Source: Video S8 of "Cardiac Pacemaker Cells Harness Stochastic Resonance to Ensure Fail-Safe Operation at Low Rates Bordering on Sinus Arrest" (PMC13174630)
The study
The authors inject sine-wave or white-noise currents into single cells isolated from the rabbit sinoatrial node, the heart's pacemaker, while recording membrane potential by perforated patch. They ask how the cells respond to noisy input. Some isolated cells are 'dormant': they fire no action potentials on their own.

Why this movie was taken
It shows one dormant cell in which membrane potential and calcium were recorded simultaneously. Right: two greyscale calcium-signal videos, labelled 'Before noise' and 'During noise'; brighter means more calcium. Left, from the same recording: membrane potential (blue, mV) and global cytosolic calcium (green, arbitrary units) over 20 s, with a yellow box marking the window analysed during noise; below, the voltage-calcium cross-correlation against lag, before noise (blue) and during noise (red). In the paper's dormant-cell protocol, noise runs from 10 to 20 s. The calcium dye, frame rate, scale, noise amplitude for this cell and exact video time windows are not stated in the material available.

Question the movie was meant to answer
Does injected noise current affect calcium signals within the cell and their relation to membrane potential, and if so, how?

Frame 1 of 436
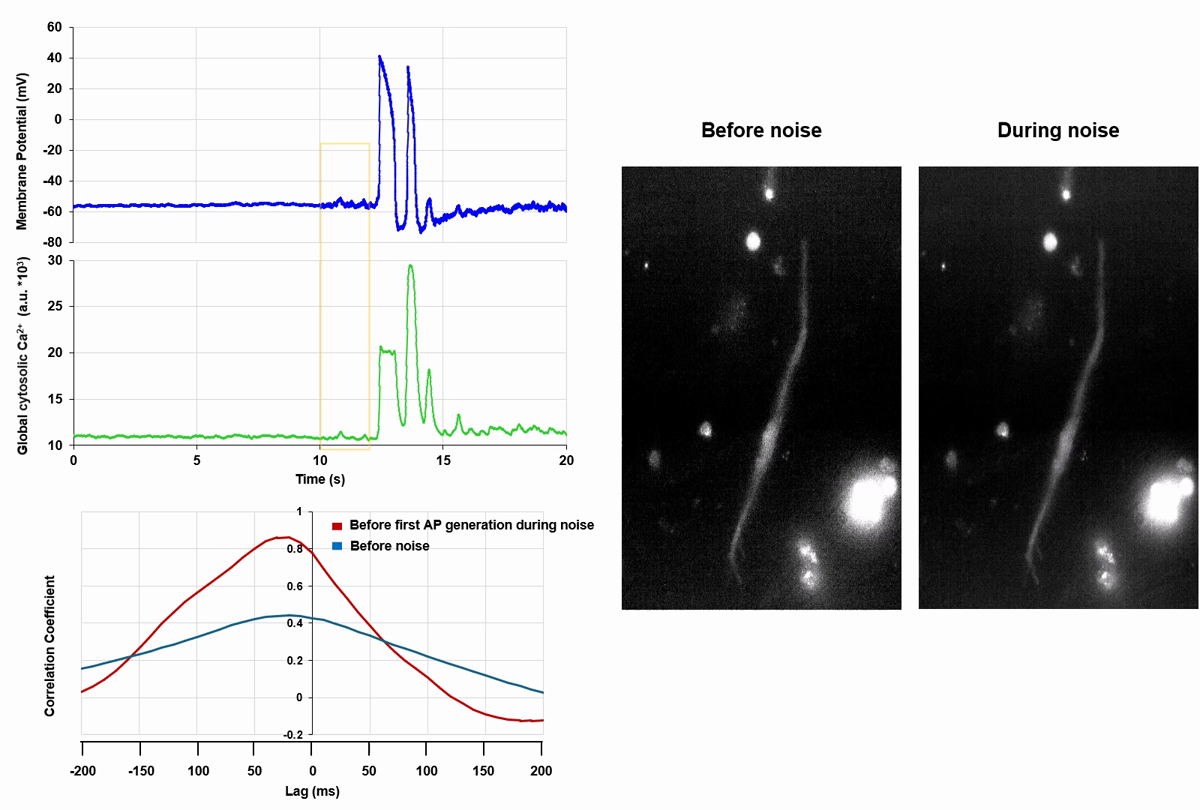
This is a single pacemaker cell from the rabbit sinoatrial node, a slender spindle swollen in the middle, probably around its nucleus. In firing nodal cells, two coupled oscillators drive the beat. Membrane channels, including HCN and L- and T-type calcium channels, depolarise the cell, while the sarcoplasmic reticulum releases calcium locally through ryanodine receptors. The sodium-calcium exchanger extrudes that calcium and carries inward current, so each release nudges the voltage toward threshold, and calcium entry can trigger more release.

In this dormant cell the two are evidently too weak or poorly synchronised to reach threshold. Membrane potential sits near -56 mV for 10 s with global calcium flat, yet the two still correlate modestly, at about 0.44. The experiment asks whether noise current can engage this loop. The full traces already show that, after about 2.4 s of noise, the cell fires two action potentials with large calcium transients, then only smaller, declining responses. In the boxed window before firing, the correlation peaks near 0.86, though shared drive from the noise could contribute.

At this moment both views show the cell at rest, with dim, fairly even calcium along its length and no distinct local release or wave.

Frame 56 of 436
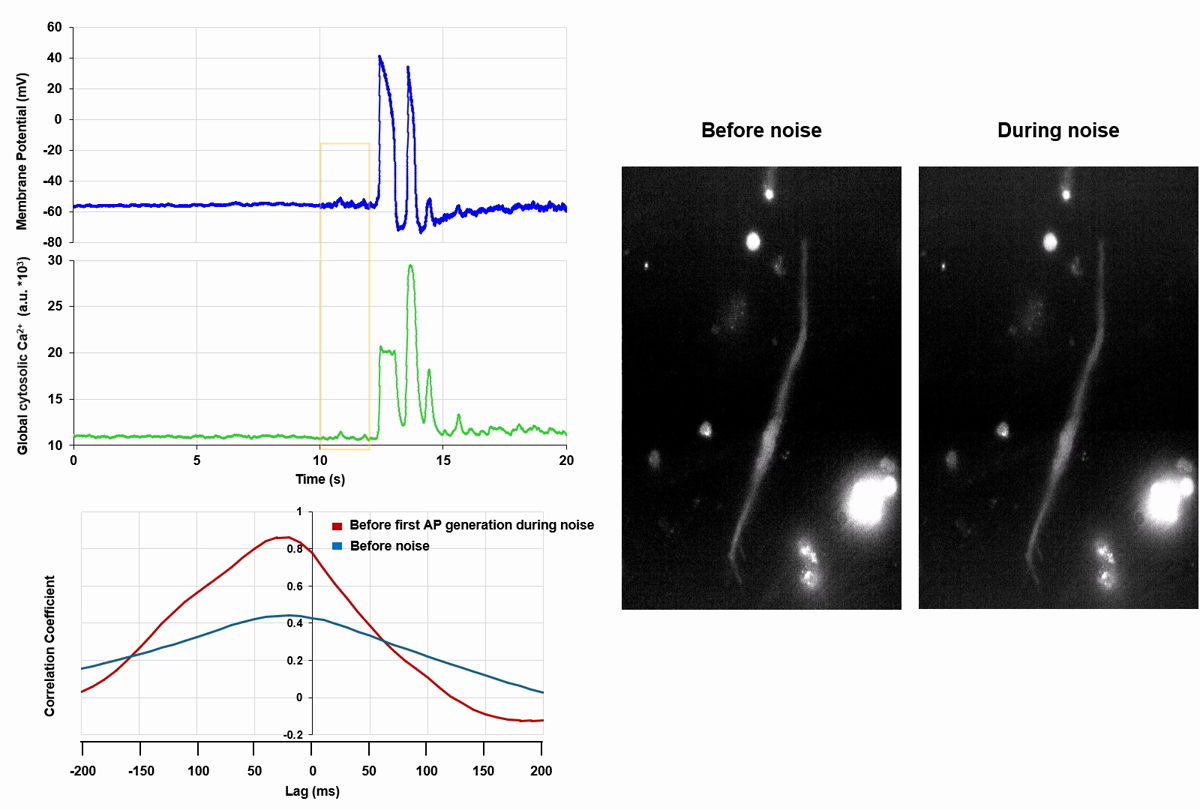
The cell gives its first small response to the noise, a faint calcium rise along its whole length that comes and goes within about 0.4 s. Around frame 38 calcium climbs about 14% above rest in the swollen middle and the adjoining part of the long process, and 8-11% toward both ends, then fades by about frame 48. The view before noise shows no matching rise. Matching the images to the trace, the noise view runs from 10 to 20 s at about 43 frames per second, so this is the small calcium bump at 10.8 s, when the membrane depolarises by a few millivolts to about -51 mV.

No spark or travelling front marks a starting point, and the middle does not detectably lead the ends. From about -56 mV, such a step could open a few low-threshold calcium channels, probably T-type or Cav1.3, along the membrane and recruit some ryanodine receptors. Many small reticulum releases could look the same and would depolarise the membrane through sodium-calcium exchange, so the images cannot yet separate the two. The cell does not contract.

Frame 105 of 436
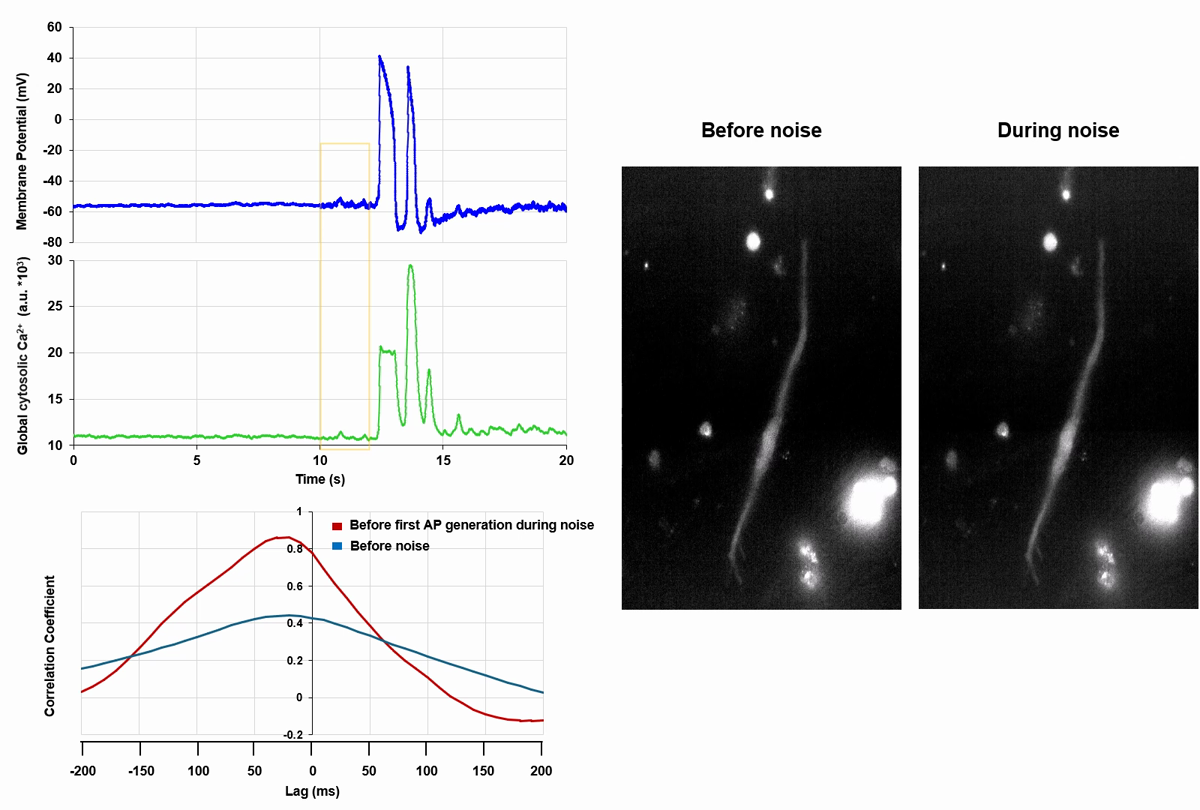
The cell gives a second, weaker response to the noise and then starts a larger rise. Near frame 80, about 11.8 s, calcium lifts by roughly 4-8% along the cell and fades again within about six frames, close to the limit of detection but coinciding with a small calcium bump and a small depolarisation in the trace. From frame 103 a stronger rise follows: by frame 105 calcium is up about 25% in the middle and the adjoining long process, about 17% in the process toward the fork and about 10% at both tips, while the view before noise stays level. The trace shows voltage creeping from -56 to about -51 mV at this time.

The rise is strongest centrally but present everywhere from the start, with no discrete spark or front. That fits calcium entry through channels spread over the membrane, because a cell this small should depolarise almost uniformly under injected current. Many small reticulum releases, too brief or faint to resolve here, could look the same. The cross-correlation does not settle the order. Both curves peak about 20-25 ms from zero lag, and in the plotted traces calcium seems to trail voltage by at most a few tens of milliseconds, which dye kinetics alone could cause.

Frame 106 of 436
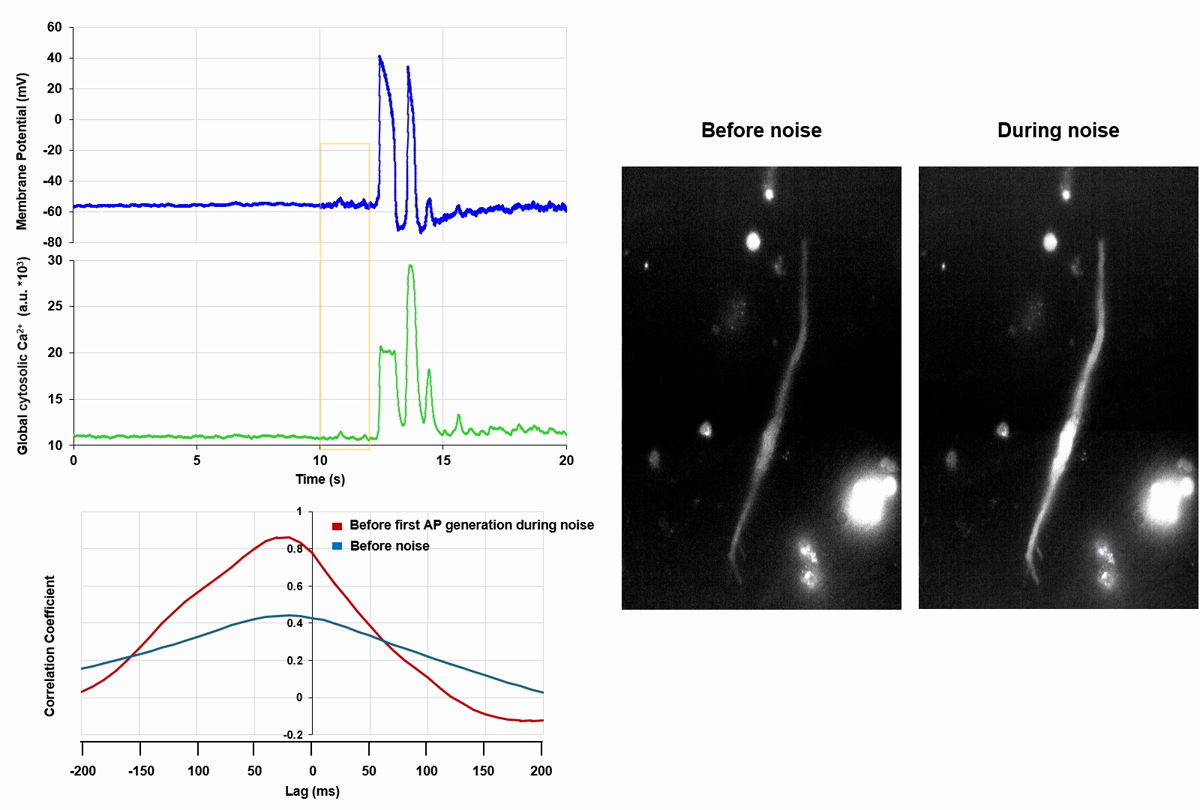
The cell now mounts a whole-cell calcium transient, almost certainly its first action potential under noise. Within one frame, calcium rises along the entire spindle, from the swollen middle into both thin ends, while the view before noise stays dim. The faint central rise of the previous few frames was its foot.

No front crosses the cell. Calcium waves in cardiac cells typically spread at around 100 µm/s (PMC5932313), so at about 43 frames per second a wave would advance only some 2 µm per frame. A near-simultaneous rise instead fits a voltage upstroke that opens L-type channels all along the membrane, with their calcium triggering ryanodine receptors throughout the cell. The trace agrees: voltage creeps from about -56 to -51 mV, then jumps to +40 mV, as global calcium climbs steeply from 11 to 20 units.

The dormant cell therefore still has working excitation and calcium release machinery. What brought it to threshold, noise current alone or diffuse calcium release aiding it, remains unresolved here.

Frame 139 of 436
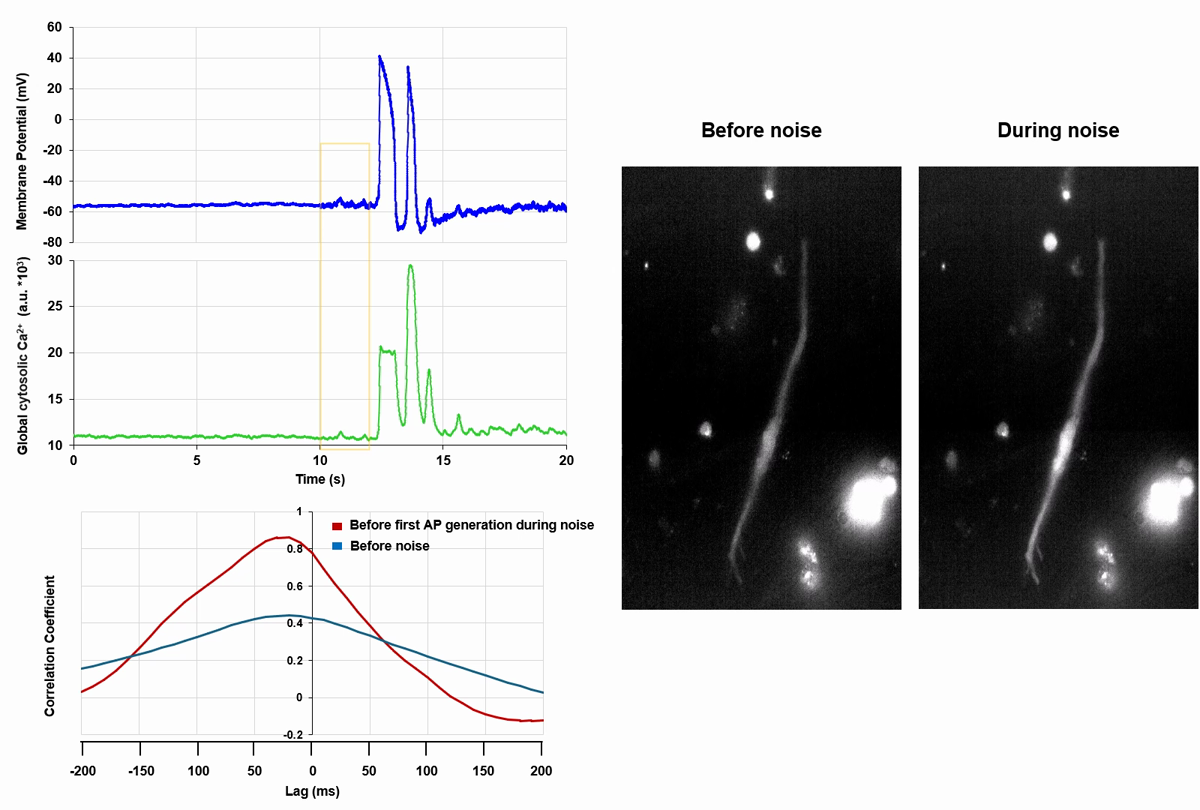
The cell holds its calcium high along its whole length through a long action potential plateau, then clears it. The process toward the forked end keeps filling for the first 0.4 s or so, while the rest stays level. Near the close, calcium falls in both processes and, a few frames later, visibly in the middle, where a saturated display could hide an earlier fall. This matches the trace, where calcium sits near 20 units for about 0.6 s while voltage declines slowly, then falls as the membrane repolarises toward -70 mV.

The plateau probably reflects L-type entry and reticulum release balancing removal. Dye saturation is unlikely, since the next transient reaches about 29 units. Once repolarisation shuts the channels, SERCA and the sodium-calcium exchanger would win; reloading the reticulum could help explain that larger second transient.

The cell does not shorten, so this amount of calcium, even held for half a second, does not visibly engage its myofilaments.

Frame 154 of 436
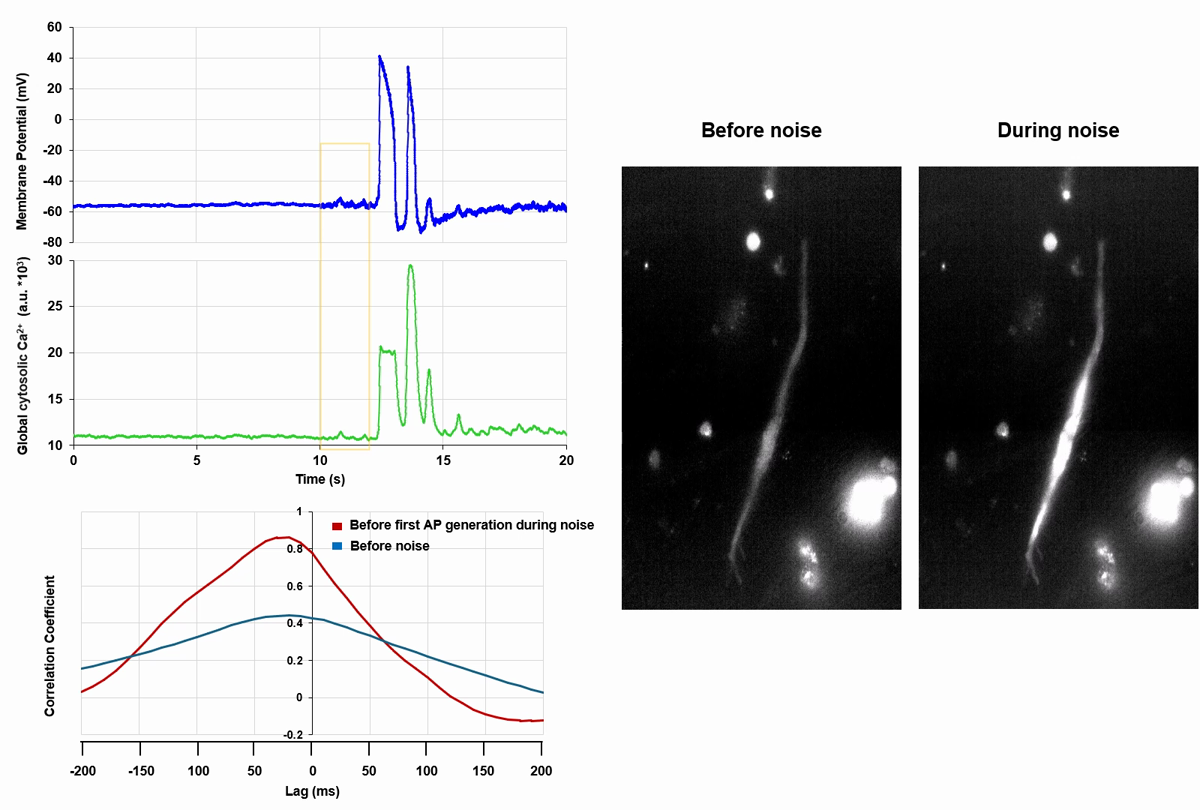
The cell clears its first transient, then starts a second that, unlike the first, begins locally. Calcium falls to within roughly 10-40% of rest along the spindle. From about frame 147 a spot on the side of the swollen middle facing the forked end brightens over several frames. Two more sites then ignite apart from it, one in the long process beside the middle by frame 152 and one near the fork by frame 153, with dimmer stretches between them. Separate starts like these are probably reticulum releases through ryanodine receptors, not one travelling wave. By frame 154 they have flared and nearly joined, and the far end of the long process begins to rise.

Matched to the trace, the first spot appears while the membrane is still near -70 mV, too negative for most calcium channels, and voltage climbs to about -60 mV before the upstroke near frame 154. Nodal cells can release calcium locally even with voltage clamped (PMC6121616). Exchanger current from these sites could therefore have helped carry the membrane to threshold. Noise was also being injected, and the match is good only to about two frames, so causation is unproven.

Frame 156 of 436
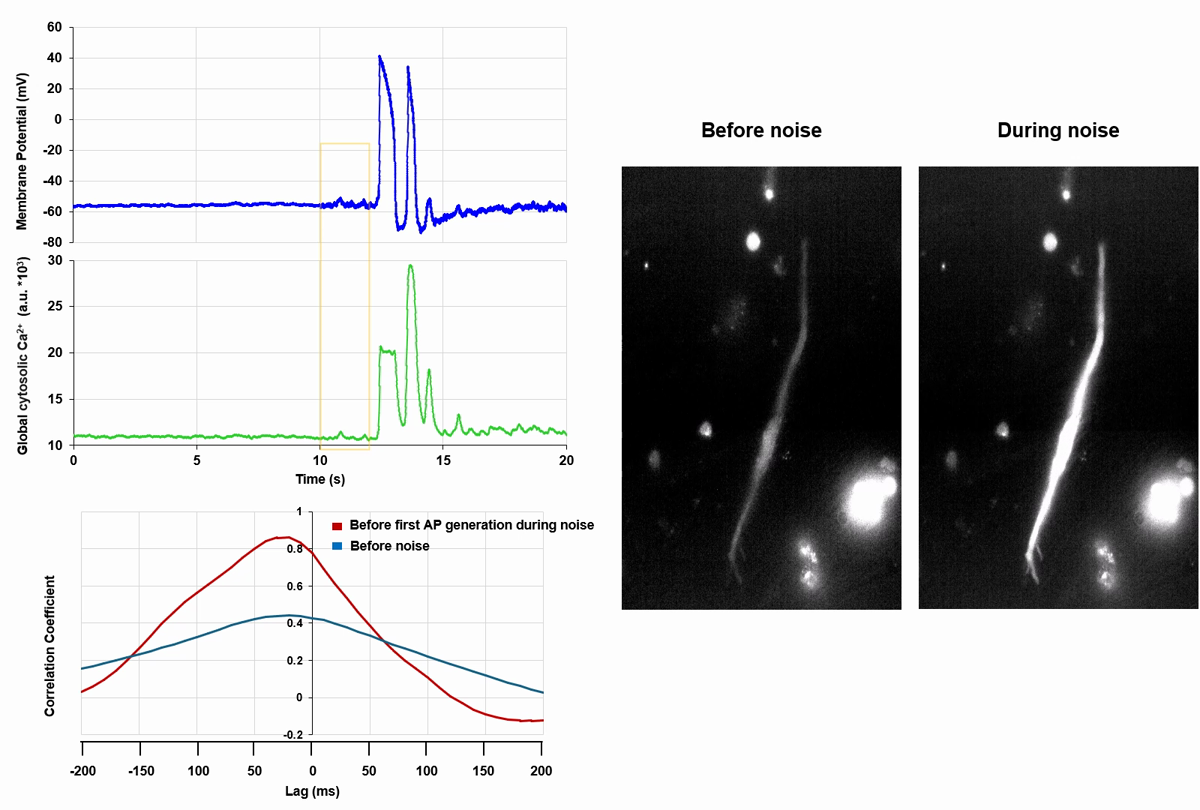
The cell completes its second transient by recruiting the parts that lagged. Within two frames, calcium rises through the far end of the long, bent process and in the forked tip, so the whole spindle is now bright while the view before noise stays dim. The far end was late, not unresponsive.

At about 43 frames per second this took under 50 ms, far too fast for a typical calcium wave to cover nearly half the cell. The second upstroke more likely opened L-type channels along the membrane, and their calcium triggered ryanodine receptors throughout. The transient therefore appears to have two stages: local release first, then voltage-synchronised recruitment. The far end remains dimmer, perhaps from weaker release or simply less dye in a thinner process. The middle looks saturated on this display, but the trace's 29-unit peak, against 20 for the first, supports a larger global response.

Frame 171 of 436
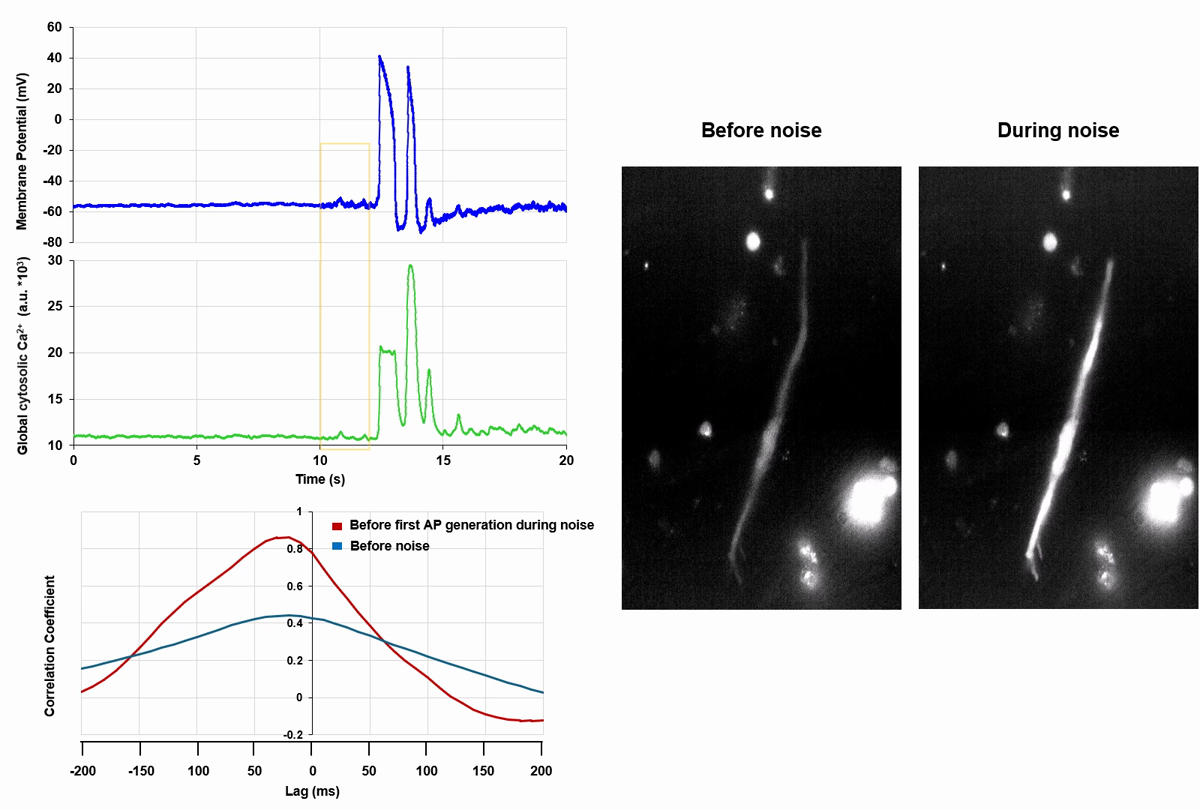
The cell now contracts, which it did not do during its first transient. The long process straightens as its far end pulls toward the middle, while the forked end barely moves, probably because it adheres to the dish. Along its axis the cell shortens by roughly 8%, mostly within the first three frames, or about 0.07 s, just after calcium flooded the far process. Calcium probably bound troponin C and engaged actin-myosin cross-bridges; the larger second transient may have crossed a steep, cooperative threshold that the first did not.

Calcium stays high for several more frames, then falls as removal overtakes release, and by the close the far end has already recovered about a third of the shortening. Clearance is uneven: calcium drops beside the swollen middle while the middle and segments of both processes stay bright. Local differences in SERCA uptake, exchanger activity or continuing release could explain this, and slow nuclear calcium clearance could prolong the signal in the middle. Thickness and movement also affect brightness, so these patches alone do not demonstrate new release.

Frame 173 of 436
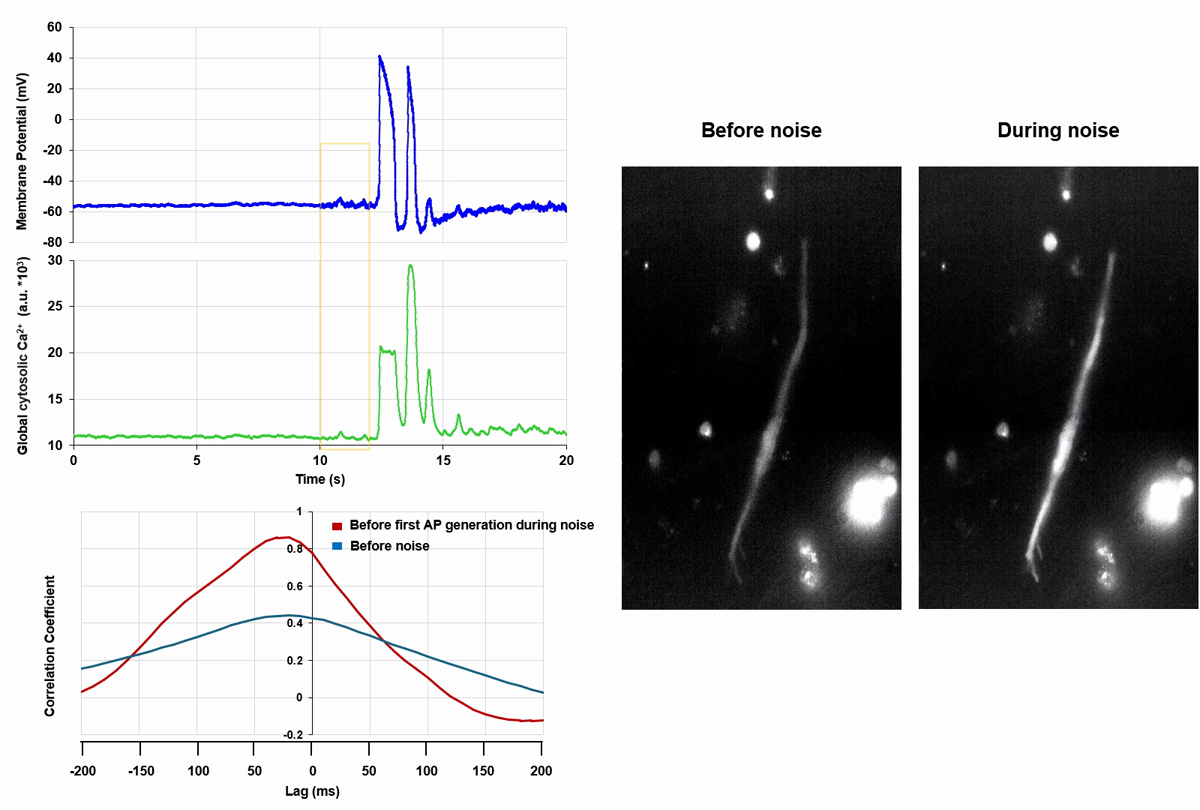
The cell is now relaxing as it clears its second calcium transient. Calcium falls along the whole spindle within two frames, and the far end of the long process slides back outward, regaining about a fifth of the shortening in this step and bringing the total recovery to somewhat over half, while the forked end stays put. Falling calcium probably lets troponin C release its calcium, so cross-bridges detach and elastic elements such as titin re-extend the cell. The process is still straighter than in the view before noise, so relaxation is incomplete.

The patches that had stayed bright in both processes fade along with the rest, which weakens the case for sustained local release there and favours uneven removal or thickness. The swollen middle remains brightest, as slow nuclear clearance or its greater depth would predict.

SERCA and the sodium-calcium exchanger probably share this removal. The exchanger's part carries inward current that would oppose repolarisation, although these images cannot show how much it contributes.

